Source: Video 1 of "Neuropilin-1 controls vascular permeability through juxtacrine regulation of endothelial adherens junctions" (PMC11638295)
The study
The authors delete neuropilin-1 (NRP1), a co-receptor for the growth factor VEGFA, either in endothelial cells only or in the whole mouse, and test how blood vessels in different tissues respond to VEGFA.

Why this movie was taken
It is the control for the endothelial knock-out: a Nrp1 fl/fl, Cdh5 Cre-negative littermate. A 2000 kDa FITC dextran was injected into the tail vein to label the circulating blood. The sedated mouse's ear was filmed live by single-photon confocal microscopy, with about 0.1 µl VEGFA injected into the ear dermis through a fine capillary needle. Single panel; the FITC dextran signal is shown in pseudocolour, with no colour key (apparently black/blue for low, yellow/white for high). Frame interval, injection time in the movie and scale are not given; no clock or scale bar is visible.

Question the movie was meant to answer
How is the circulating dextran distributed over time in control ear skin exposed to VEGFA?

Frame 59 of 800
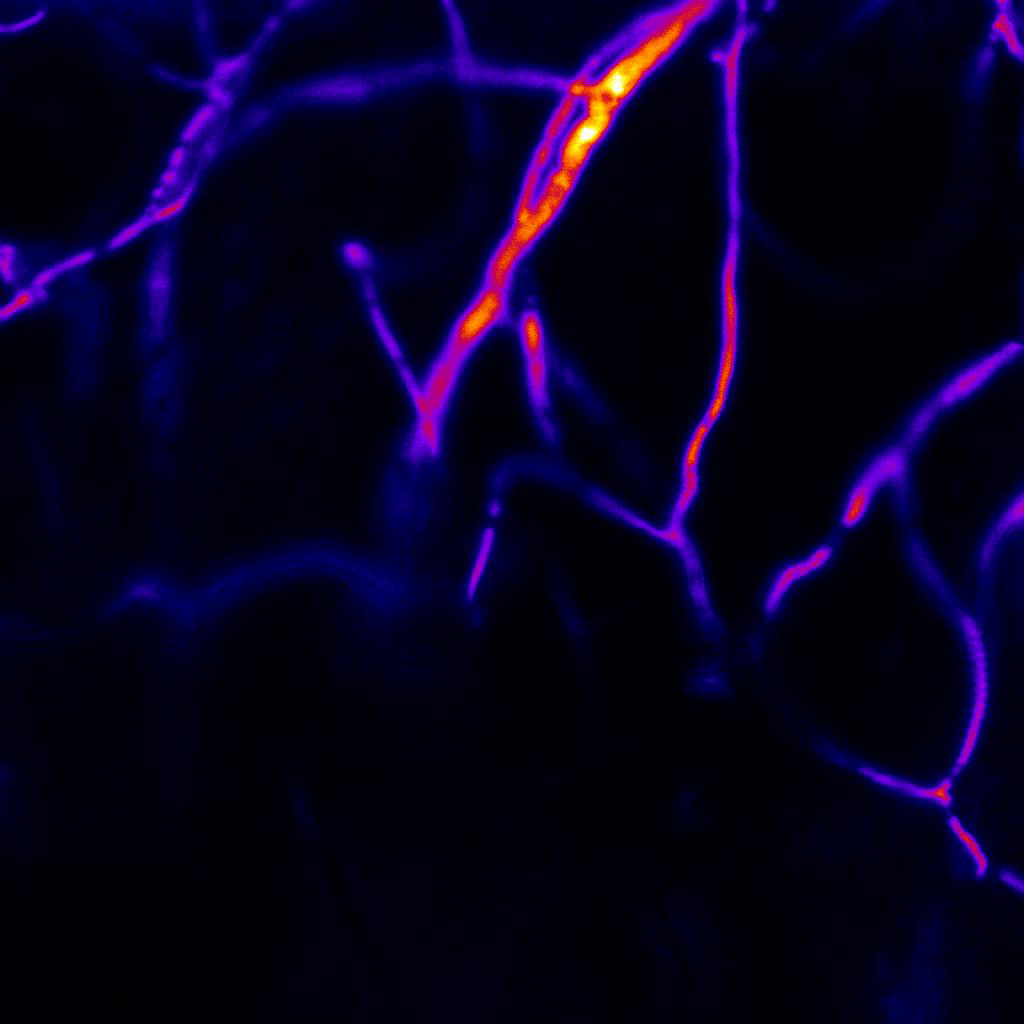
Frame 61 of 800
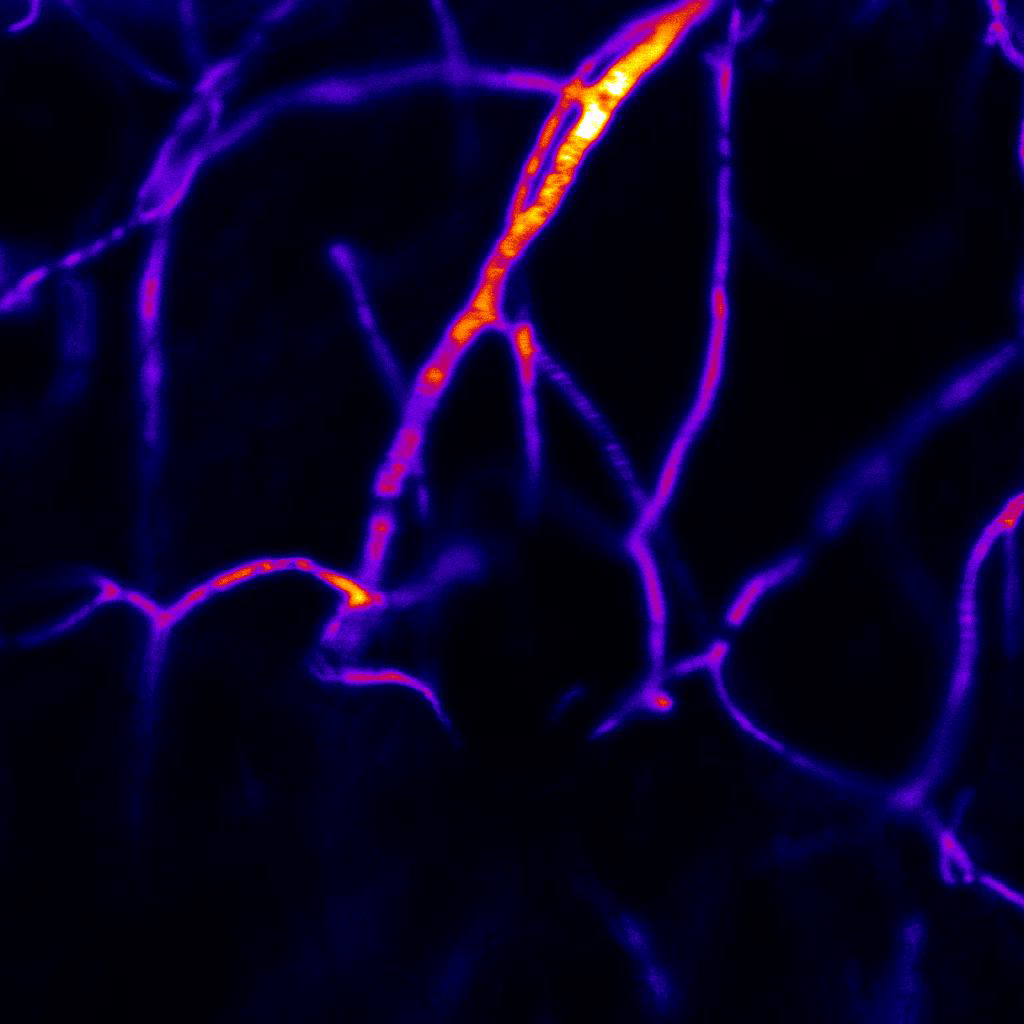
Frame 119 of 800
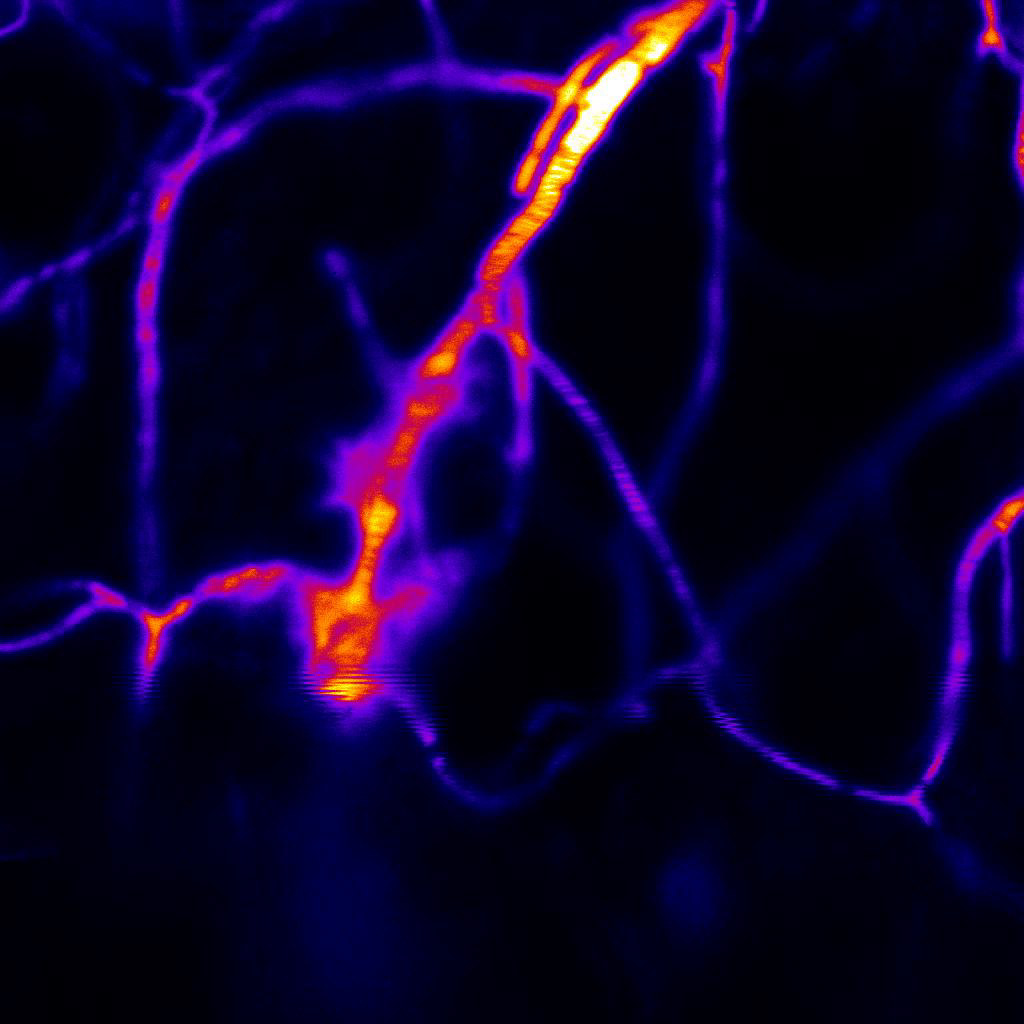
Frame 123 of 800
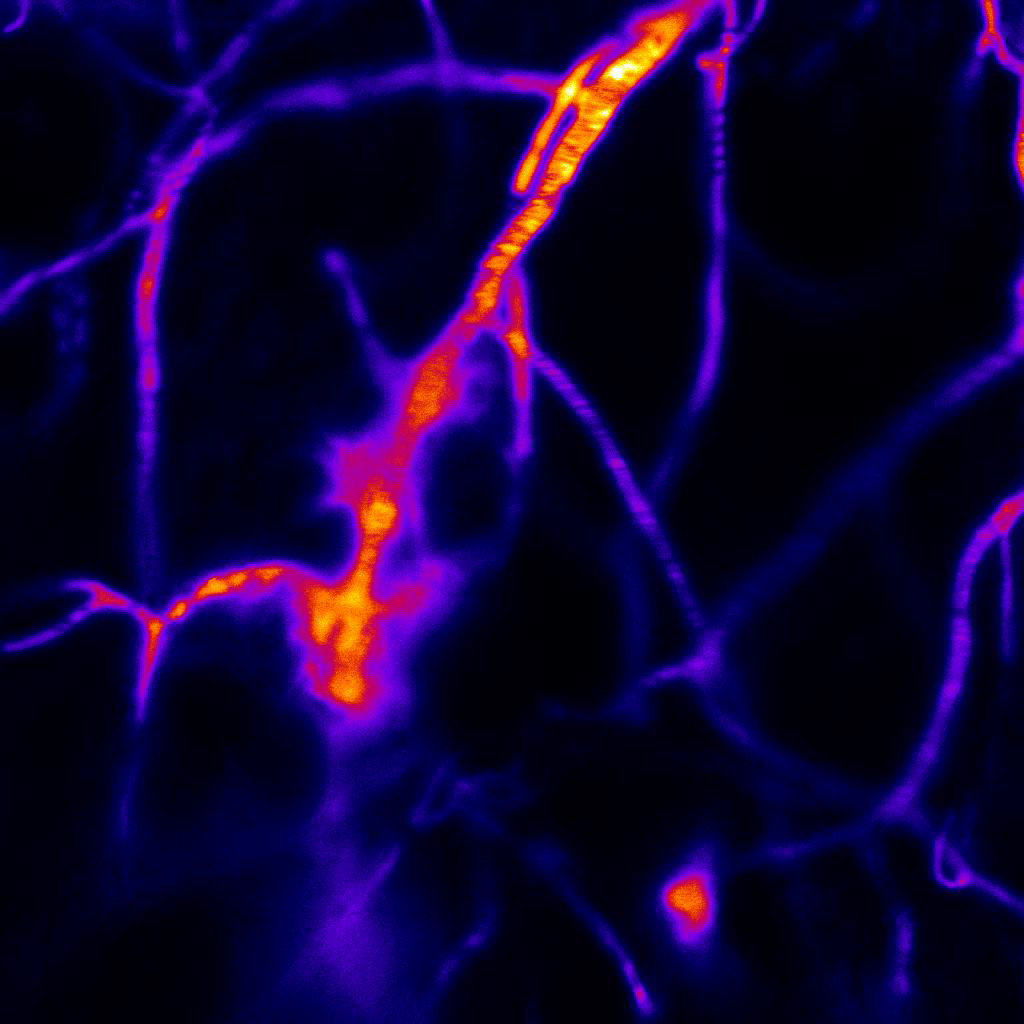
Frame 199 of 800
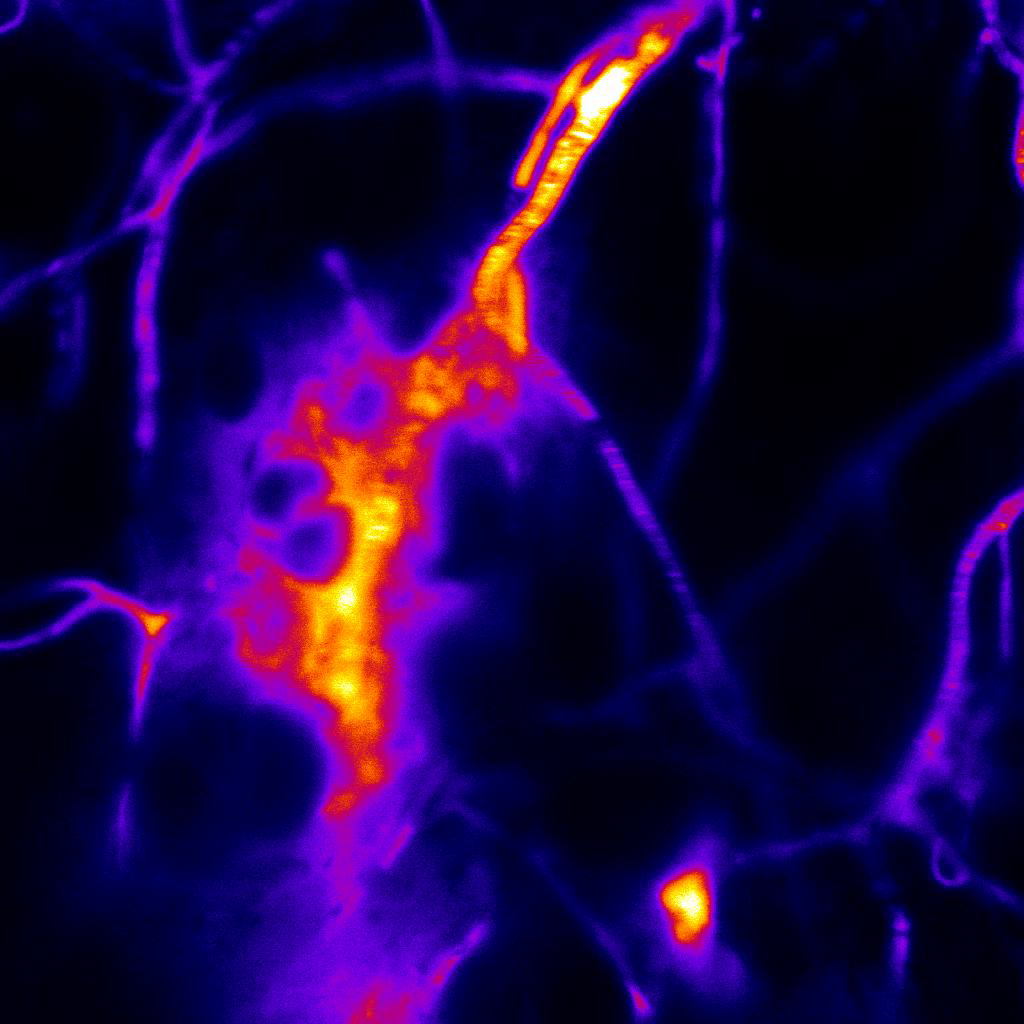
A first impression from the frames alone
Trunk leakage starts at several separate foci with narrower, less leaky segments between them. Seen: at 115 the trunk is a chain of swollen bright foci joined by narrow necks. By 119-123 irregular clouds sit on these foci, and by 160 they have merged. At 92 the same segment was a smooth-edged tube. Inference: the barrier may give way first at hot spots, such as clusters of susceptible junctions, pericyte gaps or side-branch mouths, rather than evenly along the vessel. The beads could instead be plasma pockets between packed red cells or segmental narrowing, with leakage then spreading from them. Merging hides this pattern later, so an end-point measure of leaked area would miss the number of sites.

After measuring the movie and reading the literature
Vessel leak begins at separate spots, then merges
After a growth-factor injection, the one skin vein measured here starts to leak at three fixed spots with tighter stretches between them, and the leaks then spread into one cloud; leakage at distinct points along vessels is already published and is the paper's own unit of counting.

What cannot be tested comes first. There is no movie without VEGFA and no junction or pericyte marker, so the reason the sites lie where they do is unknown.

The observation itself holds, for three sites on the one trunk measured. Just outside the wall, dextran does not escape evenly. The arched junction and a spot about 100 px below the upper junction brighten first, by frames 105-107, and a third near 200-220 px follows by 111. At frame 113 the third spot had gained 40 units on its left flank against 2 in the lower neck. Three main clouds are resolved from 109 to 117 and form one by 137; at a higher threshold they fuse only after 149. The same measure on pre-leak frames finds almost nothing. Tearing and refocusing at 99-105 and 119-123 blur exact onset, but growth is direct in the steady frames 107-117.

Three results narrow the claim. The upper site is nearly one-sided: on its left flank it barely exceeds the neck. The bright beads inside the vessel are not the clouds; they wander, and the lumen was uneven before leakage. Part of the tight lower neck is tissue geometry: a round void lies against its left side, which stays dim for hundreds of frames while the right flank evens out. The right flank also lagged early, so the void is not the whole explanation.

Leakage began focally in 4 of 4 other movies. Several foci merged in 3 of 4, with counts supporting two of these and only visual evidence in the third, where focus changes spoiled the count. The fourth showed one patch beside intact vessel.

This is ordinary for the assay. The source paper defines leakage sites as concentrated extravascular dextran and counts them per vessel length; Figure 1D shows this very vessel and Figure 1E plots the counts. Its supplementary figures do not show this experiment, by their legends. Honkura et al. 2018, using the same ear, ligand and dextran, wrote that leakage occurred at distinct points established at intervals along the vessel. A Claudin5 study uses the same unit.

What is left is small: on one venule, neighbouring sites fuse within roughly 25-30 frames, so late counts could be low. Separate foci and merger are seen. Local weakness of the wall is inferred (about 85%), and its molecular basis is untested.

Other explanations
1. Tissue geometry: even leakage blocked by round dark structures (perhaps follicles or fat cells; not identified). About 30% as a contributor, 7% as the whole. For: a sharp-edged void faces the lower neck, and the left deficit there persists (60.6 v 130.6 at frame 581) while the right flank evens out (69.5 v 66.5). Against: the right lower neck also lagged early (10.5 v 20.6-32.2 at 109).

2. Plasma pockets between packed red cells: explains some luminal beads, which wander or fade and lose correlation with the left flank (0.66 at 109, -0.25 at 159). Does not explain fixed, growing clouds. About 3% for the clouds.

3. Focus or compression artefact: affects timing, but clouds grow through steady frames 107-117 and persist for hundreds of frames; pre-leak control nearly empty. About 3%.

4. Segmental constriction: necks stay near pre-leak width (24-34 px) while foci widen. About 2% as the whole.

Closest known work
Nearest: PMC6048163 (Honkura 2018, opened): same ear assay, VEGFA164 and 2000 kDa dextran; 'Leakage occurred at distinct points (denoted leakage points...) that were established at intervals along the vessel length', with kymographs at single points. Same phenomenon. Left as new: only the merger of neighbouring points on one venule, not seen in the passages read. 
PMC9348850 (Claudin5 study, 2022, opened): leakage sites per length, lag and per-site rate in ear skin; leakage compared between Claudin5-reporter-positive and -negative vessels. Differs in stimulus (histamine). 
PMC11638295 (source, opened): counts the same sites.

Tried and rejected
Travelling plasma beads as origin of the clouds: rejected, flank pattern is stationary, though luminal beads do wander. Uniform rise along both flanks: rejected. Scan tearing or refocus as sole cause: rejected, but limits onset timing. Void geometry as sole cause: rejected because the right lower neck also lagged, though the void helps keep the left side dark. Cloud counting in MOESM4: discarded, because focus change makes vessels appear as gain; MOESM7 counts at frame 251 (12 clouds) are affected in the same way, with vessels visible in its gain image. Branch-mouth association: not tested, too few sites.

